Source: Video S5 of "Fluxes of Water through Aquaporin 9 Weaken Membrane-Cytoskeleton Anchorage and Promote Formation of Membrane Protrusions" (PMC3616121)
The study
The authors overexpress fluorescently tagged AQP9, a membrane water channel, in cultured human HEK-293 cells. They use live imaging to examine AQP9 and the actin cytoskeleton in membrane protrusions such as filopodia and blebs, and they also test local water addition, AQP9 inhibitors and actin drugs.

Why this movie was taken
It belongs to the part on blebs in cells that bleb spontaneously, with no water or drug added. The cells stably overexpress GFP-AQP9, the only marker shown. Single panel, one optical section (structured-illumination confocal). The colour is a pseudo-colour 'fire' scale of GFP-AQP9 intensity, from dark purple (low) to yellow and white (high), adjusted linearly. White arrows in the video mark example sites chosen by the authors. Frames are 10 s apart, and the printed clock runs from 0 to 290 s. No scale bar is stated; the methods give 0.1 µm per pixel for GFP-AQP9-only recordings, but this may not hold for the exported video.

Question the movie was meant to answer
How is AQP9 distributed along the membrane of a blebbing cell over time, and is there any relation between its distribution and the blebs?

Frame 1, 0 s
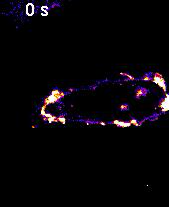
The plasma membrane of this HEK-293 cell carries GFP-AQP9, a tetrameric channel that lets water, and small solutes such as glycerol, cross along their gradients. Beneath the membrane lies the actomyosin cortex, unlabelled here. In blebbing cells generally, the membrane detaches from the cortex or the cortex breaks, and cytoplasmic pressure inflates the unsupported membrane within seconds to tens of seconds. Actin then reassembles under the bleb and myosin pulls it back over a minute or so. Local water entry through AQP9 could help drive that expansion, so the movie asks whether the channel's distribution changes where and when blebs form.

At this moment AQP9 is already very uneven around the elongated cell. It is concentrated in patches at both ends and along one long flank, while the membrane between them is only faintly labelled. The patches could be channel clusters, but folded or stacked membrane would also raise the signal, and the brightest are saturated. A thin labelled process beside the opposite flank is probably a filopodium or a retraction fibre. Two spots inside the outline may be endosomal or secretory compartments, or membrane folds cut by the section. The contour bulges slightly near some patches, but one frame cannot show whether any bleb is growing or retracting.

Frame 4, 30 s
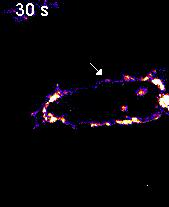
The cell is remodelling its thin protrusions faster than its main AQP9 domains. The process beside the weakly labelled flank shortens and crumples into a compact spot against the membrane within 30 s, as a retracting or buckling filopodium would, although tilting out of the section could look similar. Labelled projections meanwhile become visible at both ends, including a thin, branched one now traceable to the cell body at the narrow end. They may be extending filopodia or existing fibres moving into the section.

The large AQP9 patches stay in place, so the channel is probably held or exchanged slowly there, or sits in stable membrane folds. Some become smaller and less saturated, which could mean dispersal or unfolding, but a focus shift or bleaching would also dim them.

The authors' arrow marks a low shoulder on the faint flank. The membrane there carries little AQP9 and has hardly moved outward, so this could be an early bleb but is not yet clear expansion, and no local AQP9 build-up precedes it so far.

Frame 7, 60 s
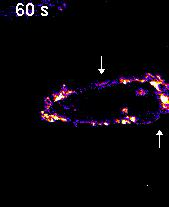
The cell appears to finish one small bleb as another begins. On the faint flank, AQP9 rises several-fold at the shoulder by 40 s, while the shoulder still keeps its sharp step. Only then, by 50-60 s, does the membrane sink into a smooth contour, so it probably was a bleb and is now being drawn back. By 60 s the first spot has weakened to about half, and the label forms a broader, doubled band reaching toward the narrow end. Crumpling during retraction would concentrate the signal, but the rise starts before retraction is visible, so recruitment, or folding that began above or below the section, could contribute.

On the opposite flank near the broad end, the second arrow's site, the membrane swells from a shallow slope into a rounded corner by 60 s. Its AQP9 signal has dropped to about a fifth of the 30 s level by 50 s, as expected if folded membrane is paid out over a larger area; stretching alone could not do this, because a bilayer tolerates only about 4% (PMC3989058). Faint signal inside it may mark membrane left behind.

AQP9 thus falls during growth here, and rises before and during retraction. Projections at both ends meanwhile collapse toward the cell.

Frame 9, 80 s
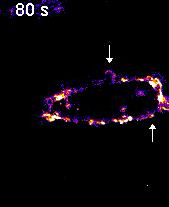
The cell has pushed out its clearest bleb so far, on the faint flank: the membrane is only slightly arched at 70 s and forms a steep-sided dome by 80 s. Expansion within about 10 s fits pressure-driven inflation after local cortex failure, though a bleb entering the section sideways could look similar. The dome rises at the broad-end side of the stretch where AQP9 had increased, so the enrichment may have marked the site before growth as well as accompanying retraction. It does not peak at launch, however: AQP9 there was highest at 40 s and had fallen to about a third by 70 s, before the steep outgrowth. AQP9 outlines the dome weakly and more on one side. Water entry could assist the swelling, but spare membrane from the earlier fold could equally feed it.

At the second arrow, the rounded corner is drawn inward by 70 s and flattened by 80 s, while AQP9 rises along it to a bright spot. This repeats the link with retraction, through either recruitment or membrane folding. At the broad end, an AQP9-lined loop at 70 s closes down against the bright patch by 80 s, probably a projection folding back.

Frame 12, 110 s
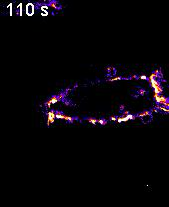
The cell now has two blebs at different stages. On the faint flank, the dome rounds up into a larger, narrow-necked bleb by 90-100 s, then stops growing. By 110 s its thin AQP9 outline breaks into spots, brightest near the tip, perhaps as the membrane begins to crumple during cortex reassembly, though it has not clearly shrunk and may be drifting out of focus.

At the second site, AQP9 forms a bright spot at 90 s, and a thin-walled bleb appears there by 100 s and is still present at 110 s. As on the first flank, enrichment during flattening precedes renewed blebbing, so folded membrane or clustered channel could prepare the site; water flux itself is not visible.

Both bleb walls carry little AQP9, while a line across each base brightens by 110 s. In other blebbing cells, tubular membrane invaginations form at the base during expansion and hold back some membrane proteins (PMC13213987), which would give such a line. Tethering to the cortex is another option, although actin-depolymerising drugs did not change AQP9 diffusion in HEK-293 cells (PMC8399444). Body membrane passing behind the neck could also produce it.

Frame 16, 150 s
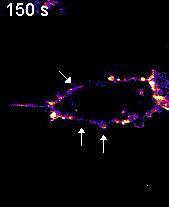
The cell is now retracting the dome on the faint flank, as its spotted outline at 110 s suggested. The bleb shrinks steadily from 120 s, and by 150 s AQP9 has condensed into one bright knot at the membrane. Signal from bleb plus base is about 1.6 times its 100 s value, as expected if actomyosin gathers membrane from above and below into the section, though recruitment could add more.

Halfway along the opposite flank, at the authors' arrow nearer the broad end, two bright AQP9 patches persist until 130 s, then lose about 60% of their signal within 10 s as the membrane pushes out into a small peak. Unfolding stored membrane or releasing clustered channels would explain this. The rest of that flank dims by a third to a half at the same time, so part of the loss is probably the flank leaving the section. Beside it, a tiny bleb seen at 120-130 s has gone by 140 s.

At the second site, the bleb loses its outline by 120 s, and a thin-walled bleb stands just beside it from 130 to 150 s, probably a new one. Near the narrow end, a shoulder gains AQP9 as it flattens. The long filopodium-like process there is faintly visible along much of its length by 130 s, so it probably moved into the section rather than grew.

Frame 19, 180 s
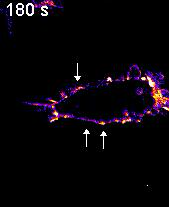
The cell launches a new bleb while older ones retract. On the formerly faint flank near the broad end, the membrane only arches slightly at 170 s, then balloons into a rounded, thin-walled bleb by 180 s. AQP9 is modestly raised in the arch but sparse over the bleb, with bright spots flanking its base, as unfolding membrane would leave it. The neighbouring knot left by the earlier dome stays bright without reblebbing, so AQP9 enrichment alone does not trigger a bleb within this time.

On the opposite flank, the mid-flank peak sinks gradually and AQP9 condenses into one spot by 180 s, the reverse of its dimming during outgrowth. The thin-walled bleb farther toward the broad end also collapses into bright spots. Repetition at separate sites strengthens the link between retraction and AQP9 concentration, but still cannot separate recruitment from folding. At the authors' arrow nearer the narrow end, AQP9 instead roughly doubles between 160 and 180 s along nearly flat membrane, without a visible bleb retracting there.

The long process shortens steadily, probably by retraction, though it may be leaving focus. One internal spot now resolves into a ring, perhaps a vesicle or a membrane infolding.

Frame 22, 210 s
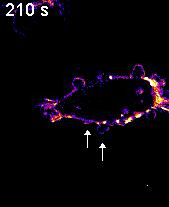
The cell now blebs from two sites where AQP9 had already concentrated. On the formerly faint flank near the narrow end, the shoulder that gained AQP9 while flattening balloons into a thin-walled bleb by 190 s, and its AQP9 band shrinks to a spot at the base that fades by 210 s, as if folded membrane were paid out into the bleb.

At the mid-flank arrow on the opposite side, the spot left by retraction brightens at 190 s, then separates into two as faint walls emerge at 200 s and outline a bleb by 210 s. Here AQP9 stays bright at the base, so outgrowth does not always disperse it; remaining folds or base invaginations may hold these channels. At the neighbouring arrow nearer the narrow end, AQP9 keeps rising, to more than twice its 180 s level by 210 s, while the membrane stays almost flat.

Enrichment is not the only starting point. Beside the older knot, very weakly labelled membrane lifts into a small arch from 200 s, while the knot itself dims to about half its 160 s signal without inflating. Whether AQP9 supplies water or only marks spare or weakly attached membrane is therefore unresolved. The bleb near the broad end has stalled without shrinking, and the long process is reduced to a stub.

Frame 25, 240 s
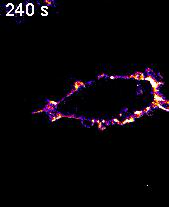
The cell is reeling in four blebs while one new one emerges. On the formerly faint flank, the stalled bleb near the broad end shrinks steadily from 220 s, whereas the one near the narrow end keeps its height until 230 s, then condenses by 240 s. The arch beside the older knot rounds into a small bleb at 220-230 s and has already collapsed into a brighter cap by 240 s; the knot itself hardly changes. On the opposite side, the mid-flank bleb completes its dome by 220 s; its wall brightens at 230 s while still rounded but slightly smaller, then crumples. That early rise could be recruitment, though slight contraction would also concentrate channels. Bright spots persist at its base throughout, so AQP9 seems to be retained there.

At the arrow nearer the narrow end, where AQP9 had been building for about 50 s, the nearly flat membrane inflates within 10 s into a thin-walled bleb by 220 s, still present at 240 s. The label along the original membrane line drops to roughly a quarter as this happens, as folded, AQP9-rich membrane paid out into the bleb would do. The small bleb beside the knot had no such build-up, so local enrichment often precedes blebbing but is not required for it.

A thin process brightens abruptly at the narrow end by 240 s; if it is the earlier one, loss of focus explains part of its shortening.

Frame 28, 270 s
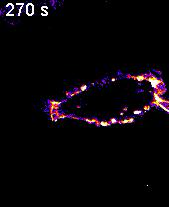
The cell is mainly completing retractions, and the bleb at the arrow nearer the narrow end now runs its full cycle. That bleb stays rounded and thin-walled at 250 s, caves in to a smaller, filled form by 260 s, and lies flat as an AQP9-rich band at 270 s. At the mid-flank site, the crumpled bleb compacts into a saturated spot; the two larger blebs reeled in on the formerly faint flank do likewise. Such repeated condensation over 10-20 s fits actomyosin folding existing membrane, although channel recruitment could contribute. The two ends of the cell also brighten, by about a fifth, without large blebs retracting there, so a small focus shift may add to the signal, but the newly flattened band gains more than threefold.

New outgrowth is limited. Between the two bright patches at the broad end, a rounded pocket with a clearly labelled wall forms by 270 s, probably a bleb, so not every outgrowth is AQP9-poor. Beside the spot near the narrow end, the membrane bulges outward into a low shoulder. The older knot dims but persists, while the remnant of the small bleb next to it brightens at 250 s and then fades.

The thin process at the narrow end is lost by 250 s, too abruptly to distinguish retraction from defocus.

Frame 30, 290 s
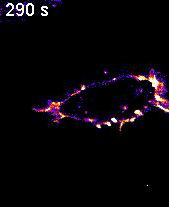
The cell ends the movie with its blebs mostly reeled in and thin processes coming out. On the flank with the row of bright AQP9 spots, an AQP9-rich band gains a short stub by 280 s, which becomes a thin, labelled spike by 290 s. This stepwise lengthening suggests a growing filopodium, though tilting into focus is possible. A nearby patch resolves into two knobs that remain compact, with no bleb.

At the narrow end, a process reappears while the blunt edge gathers into a knot. Its repeated loss and return favours focus shifts at least partly. The broad-end pocket fills in, as a collapsing bleb would, and the low shoulder flattens on the other, still faint flank.

Overall, AQP9 thins as most blebs expand, condenses as they retract, and often marks sites of later blebbing. AQP9-driven water entry remains possible, but membrane folding could produce the same pattern; a general membrane marker would help separate recruitment from folding.

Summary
This HEK-293 cell blebs repeatedly. In blebbing cells generally, membrane freed from the actomyosin cortex is inflated by cytoplasmic pressure, then pulled back as the cortex reassembles; cortex, pressure and water flow are not visible here. At 0 s GFP-AQP9 is patchy, strongest at both ends and along one flank. On the faint flank, AQP9 rises at a shoulder by 40 s, the shoulder sinks by 50-60 s, and a dome forms there by 80 s. It enlarges until 90-100 s, then collapses into an AQP9-rich knot by 150 s. On the opposite flank, patches dim as a peak emerges between 130 and 150 s, partly because that flank leaves the section; the peak collapses into a spot by 180 s, and a bleb rises there by 210-220 s. Beside it, toward the narrow end, AQP9 builds up along flat membrane from 160 to 210 s, a bleb inflates by 220 s, and it is flat again by 270 s. Several blebs condense together by 240 s. By 290 s that flank carries a row of compact AQP9 spots and a thin spike, while AQP9 remains high at the broad end throughout.

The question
The movie answers this partly. AQP9 is uneven and changes with the bleb cycle: most expanding blebs have thin, weakly labelled walls (80, 180, 210, 220 s), and retracting ones condense into bright spots or bands (150, 180, 240, 270 s). Enrichment often precedes blebbing at or beside the same site (40-60 s before the 80 s dome; 180 to 210 s; 160-210 s before the 220 s bleb, when the label rises several-fold and then drops as the membrane lifts). It is neither sufficient nor required: the faint flank's knot never clearly reblebs, and a small bleb beside it rises from very weakly labelled membrane at 200-220 s. A pocket with a clearly labelled wall forms by 270 s. The relation is therefore clear in time, but its cause is not. Without a general membrane marker, recruitment cannot be separated from folding, focus shifts change some intensities, and water entry was not measured. In zebrafish germ cells, blebs fill by redistribution of cytoplasm without a change in cell volume (PMC6391022), so external water entry cannot be assumed.

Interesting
1. AQP9 stays bright at some bleb bases while the walls are faint (110, 210-240 s). Invaginations that form at bleb bases and hold back some membrane proteins (PMC13213987) could explain this, as could remaining folds. Tethering to actin is less supported, since actin-depolymerising drugs did not change AQP9 diffusion in HEK-293 cells (PMC8399444). I am moderately sure of the pattern, not the cause. FRAP at the base and wall, with membrane and actin markers, would test this.

2. Retraction sites have different fates: one spot reblebs within about 30 s (180 to 210 s), while the dome's knot lasts from 150 s to the end without clear reblebbing, fading to less than a third of its 160 s signal. A small bleb does rise next to it, so the knot might slowly feed membrane to its surroundings, be internalised, or leave the section. My confidence is moderate, with few sites. Imaging ezrin, myosin and an endocytic marker across many sites would help.

3. A spike emerges from an AQP9-rich band on a flank that had been blebbing (280-290 s). The cell may switch locally from pressure-driven to actin-driven protrusion, perhaps reusing stored membrane. My confidence is low: it is one event, and tilting into focus is possible. Volumetric actin imaging, with formin or Arp2/3 inhibition, would test it.

